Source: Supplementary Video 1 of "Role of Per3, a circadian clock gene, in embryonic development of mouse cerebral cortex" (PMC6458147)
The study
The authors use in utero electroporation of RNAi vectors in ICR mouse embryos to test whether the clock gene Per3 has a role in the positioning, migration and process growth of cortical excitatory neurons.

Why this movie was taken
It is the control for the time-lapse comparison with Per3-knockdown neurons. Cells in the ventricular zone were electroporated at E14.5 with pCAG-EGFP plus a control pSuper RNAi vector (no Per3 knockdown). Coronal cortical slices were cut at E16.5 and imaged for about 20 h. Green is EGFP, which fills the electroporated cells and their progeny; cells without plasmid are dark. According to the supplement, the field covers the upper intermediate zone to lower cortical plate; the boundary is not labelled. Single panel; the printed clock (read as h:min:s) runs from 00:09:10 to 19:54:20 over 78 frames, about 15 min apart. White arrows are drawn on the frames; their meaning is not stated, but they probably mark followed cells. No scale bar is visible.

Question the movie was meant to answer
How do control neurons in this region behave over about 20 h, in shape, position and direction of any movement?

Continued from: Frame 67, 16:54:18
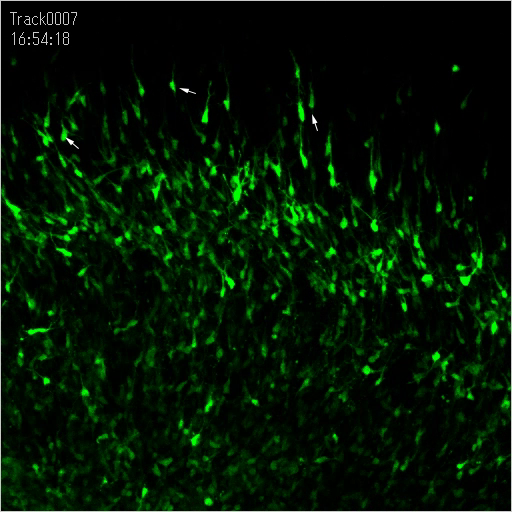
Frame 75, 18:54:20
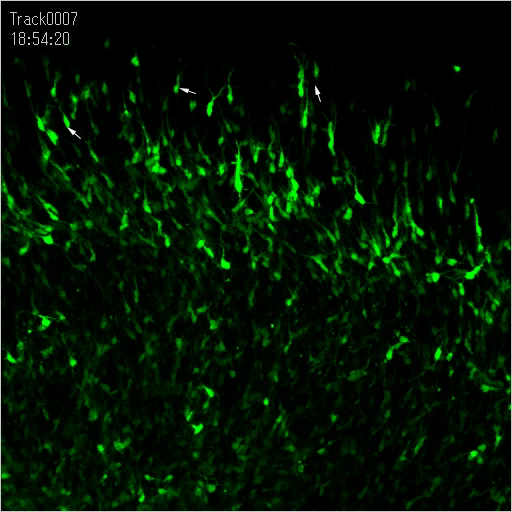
The large bright cell remodels from many branches to one leading process without travelling. Its fan persists to about 17:24, then it narrows to one spiky, upright process by 17:54, smooth and stout by 18:39, yet its soma barely moves. So a single dominant process does not by itself start an advance. Its rearward process, visible again from 17:09, shortens late. The cell has stayed intact and remodelled, so fragmentation from stress now looks less likely.

Deeper, a spindle-shaped neuron that lay just behind the neuron polarized at 11:24 draws alongside it by 17:09, where they appear to share one stout tilted process. By 17:54 one soma, probably the spindle's, has moved about three soma lengths along that path while the other lags by two. If so, one neuron overtook another on a shared track, but they overlap too closely to be sure which passed.

Ahead, the third arrowed neuron gains about two soma lengths and draws level with the probable scout, which waits while the cells behind close in. Another bipolar neuron, just deeper, advances about three soma lengths, fastest by 17:39. The left arrowed cell gains roughly one. The most distant neuron stays compact and still, and the frontmost arrowed cell holds its depth, ruling out simple drift, although many deep cells creep pia-ward by half a soma length or more.

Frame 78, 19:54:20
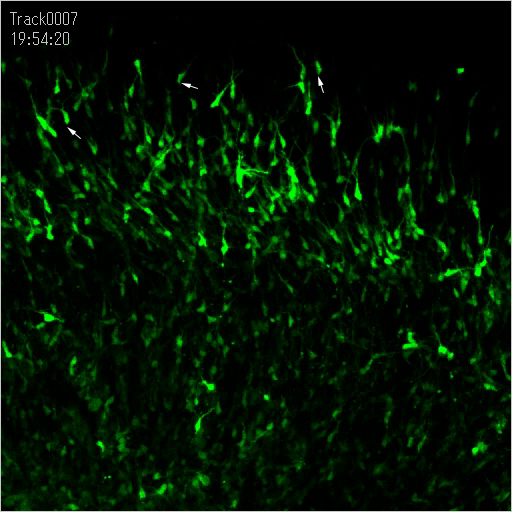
The large bright cell has returned to branching: small side spikes appear on its upright process by 19:09, longer lateral branches follow by 19:24, and by 19:54 two stout ones extend sideways while the upright process is reduced to faint beads. Its single-process state was therefore transient. The soma still hardly advances, as expected without one dominant process, though the beading reopens the possibility of stress.

A deeper neuron, probably the one that polarized between 11:24 and 12:24, does the opposite. It holds a round soma beneath a thin pia-directed process until 19:24, then becomes a spindle about one to one and a half soma lengths farther on, suggesting nuclear translocation into an established process.

At the front, the frontmost arrowed cell gains most of a soma length, while the other arrowed cells and the scout nearly hold depth. The third arrowed neuron's former follower gains less than half a soma length and puts out a side branch toward one flank, again branching while it waits. The fast bipolar neuron behind it keeps one straight leading process and gains about a soma length, mostly after 19:24. The most distant neuron remains compact and motionless.

Over 20 hours, control neurons thus mostly progress pia-ward in unsynchronised steps, with reversible branching between advances in some cells.

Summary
Excitatory neurons labelled at E14.5 leave a deep crowd and climb toward the pia. In cortex generally, multipolar cells select a leading process, then dynein and actomyosin draw the nucleus into it along radial glia; none of this machinery, nor the glia, is labelled here. At 00:09 most cells lie deep, with a few bipolar scouts ahead; one scout already steps forward by 00:54. From about 01:24, individual somata advance in separately timed jumps and pauses. Deep tissue slides away from the pia by one to two soma lengths until about 03:39, then holds until about 10:24, so early advances are underestimated; later, many deep cells creep pia-ward too. By 09:09 many tilted bipolar neurons line the front, although focal shifts exaggerate how suddenly they appear. Between 11:24 and 12:24 a branched cell forms one dominant process and its soma moves into it. Later, some slow or paused neurons branch, become simpler and branch again (15:09 to 19:54). By 19:54 many neurons fill territory that held only a few labelled cells at the start, and the deep tissue looks sparser, though dimming and focus contribute. Many neurons behind the front have not visibly arrived.

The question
The movie answers this partly. Control neurons in the leading population move predominantly toward the pia, mostly as spindle-shaped bipolar cells with a leading process ahead of the soma, in unsynchronised steps. Comparing 00:09, 05:54, 09:09, 12:24 and 19:54, the frontmost arrowed neuron gains on the order of a dozen soma lengths. The third arrowed cell gains more, though its overlap with a scout after 13:39 makes its identity uncertain. Shape changes are clearest at 11:24 to 12:24 and 16:54 to 19:54. Speeds cannot be given without a scale bar, most crowded cells cannot be followed, and this control alone cannot show what Per3 does.

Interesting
First, some neurons branch while slow or paused and become simpler around advances: one polarizes and moves (11:24 to 12:24), then branches and creeps, and probably jumps again along a single thin process by 19:54. The link is incomplete, since a large bright cell narrows to one process by 18:39 without travelling, then branches again. Polarity may therefore be reversible and not sufficient for an advance. I am moderately confident, as overlap, rotation or stress could mimic this. Sparse labelling with volumetric imaging of membrane and centrosome would test whether centrosome entry into one process precedes each advance.

Second, neurons follow one another in line, notably behind the third arrowed cell (07:09 to 13:39 and later), and a moving neuron can overtake a waiting one (the most distant scout by 03:24). They may share a radial glial fibre or contact each other. The alignment is fairly clear, but its cause is a guess. Labelling glia and neurons separately, then ablating a leader or disrupting glial adhesion, would distinguish these.

Third, neurons farthest ahead slow: the frontmost arrowed cell gains less after 09:09 than before, and the most distant neuron, fast until about 05:24, creeps with a bent leading process at 12:24 and is a compact, motionless body from 15:54 onward. They may be meeting denser cortical plate or stop signals, or the slice may be ageing and that cell dying. Confidence is low; nuclear, pial and cell-death markers, plus speed compared by depth and culture time, would help.

